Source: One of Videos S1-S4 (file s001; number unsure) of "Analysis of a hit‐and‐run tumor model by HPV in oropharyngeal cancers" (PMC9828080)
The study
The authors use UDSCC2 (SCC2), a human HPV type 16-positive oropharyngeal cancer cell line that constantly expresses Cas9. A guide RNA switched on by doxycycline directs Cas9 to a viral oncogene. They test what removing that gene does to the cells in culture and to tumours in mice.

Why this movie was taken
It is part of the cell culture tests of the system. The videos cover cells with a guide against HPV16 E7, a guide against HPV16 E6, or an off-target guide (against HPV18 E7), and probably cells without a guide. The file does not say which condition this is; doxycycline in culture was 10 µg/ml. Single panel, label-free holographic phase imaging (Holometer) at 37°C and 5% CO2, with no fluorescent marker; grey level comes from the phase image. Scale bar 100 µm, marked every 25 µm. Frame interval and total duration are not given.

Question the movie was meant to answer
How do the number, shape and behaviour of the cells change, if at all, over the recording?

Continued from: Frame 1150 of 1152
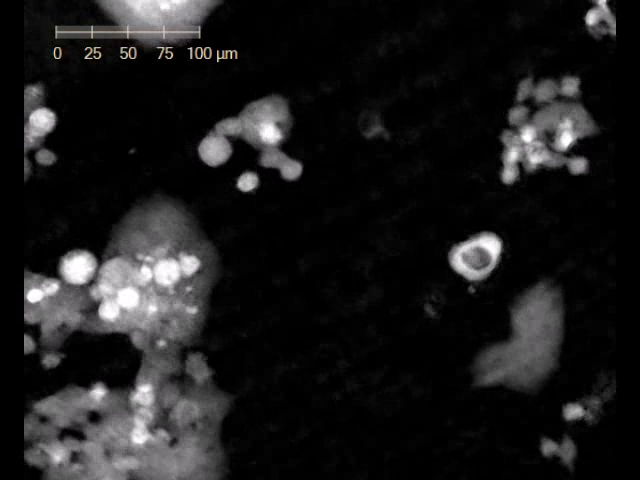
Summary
UDSCC2 cells rely on HPV16 E6 and E7 to restrain p53 and RB. From other work, losing either protein can bring arrest, senescence or death. The file gives no clock, so times here are frame numbers.

About twenty mostly compact cells at frame 1 attached, moved and divided again and again. Two isolated cells rounded together and split between 177 and 181. Their daughters divided around 395–445 and their granddaughters around 690–745, so a cycle took about 215–310 frames. Dividing cells became dense balls, stretched into ragged or beaded shapes for a few frames, then gave round daughters that rejoined their neighbours (809–817, 1019–1027). Divisions continued to 1089, 1095 and 1111. One vacuolated cell crawled off, looked torn by 577, contracted and faded by 820.

From about 830, thin sheets spread from the two large colonies, probably by actin-driven adhesion, while dense round cells remained on them. Three small round cells beside the future large-void mass hollowed and faded between about 810 and 880. The distant cluster flattened from about 960, and the colonies joined between 1107 and 1141.

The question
The number of cells rises clearly. Divisions recur in every part of the field, and the summed phase signal, which follows dry mass, rises about sixfold from frame 101 to the end away from the upper and left edges. Stacking, thick cells that saturate the image and cells crossing the edges still prevent an exact count.

Shape changes from compact single cells to broad sheets carrying dense round cells, with voids in some (910, 1054, 1150). Behaviour shifts from scattered attachment to clustering, then spreading and colony joining. A few cells probably die, but most ragged bodies that could be followed closely were dividing.

The paper's other recordings, of equal frame number, help: by the same measure two grow about sevenfold and threefold, and one does not grow at all. This movie behaves like the growing ones, so an early, efficient loss of an essential oncogene is unlikely here. The file still does not say which condition it is, and no change can be credited to E6 or E7.

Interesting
1. The elongated group looks like one smooth body, about 75 µm long at 820 and 85 µm at 1150. It is a small epithelial island: at least six descendants of the spindle-shaped cell built it, its phase signal equals roughly nine to seventeen early cells, and cells round out of it, divide and flatten back (1081–1095, 1103–1115). One enlarged, senescent cell is therefore unlikely. Fusion of some members cannot be excluded; membrane and nuclear labels would settle it.

2. The large-void mass descends from the single cell of frame 1 and showed about four bodies at 957. It opened around 1036–1039, closed again by about 1061, and gained phase signal to the end, so it was growing rather than dying. Its void later held grey, rounded content. This could be a fluid space between cells, a vacuole, or an enclosed cell; entosis, where one living cell enters another, is known in carcinomas (PMC7563411). Membrane dye, LAMP1 and a fluid-phase tracer would separate these.

3. Dense round cells persist on thin sheets. Some are mitotic, since cells around them divide this way; others may be dying or poorly attached, perhaps reflecting uneven editing if a guide is active. Their coexistence is clear, but the shares are unknown. Live caspase and cell-cycle reporters, followed by single-cell genotyping, would test this.

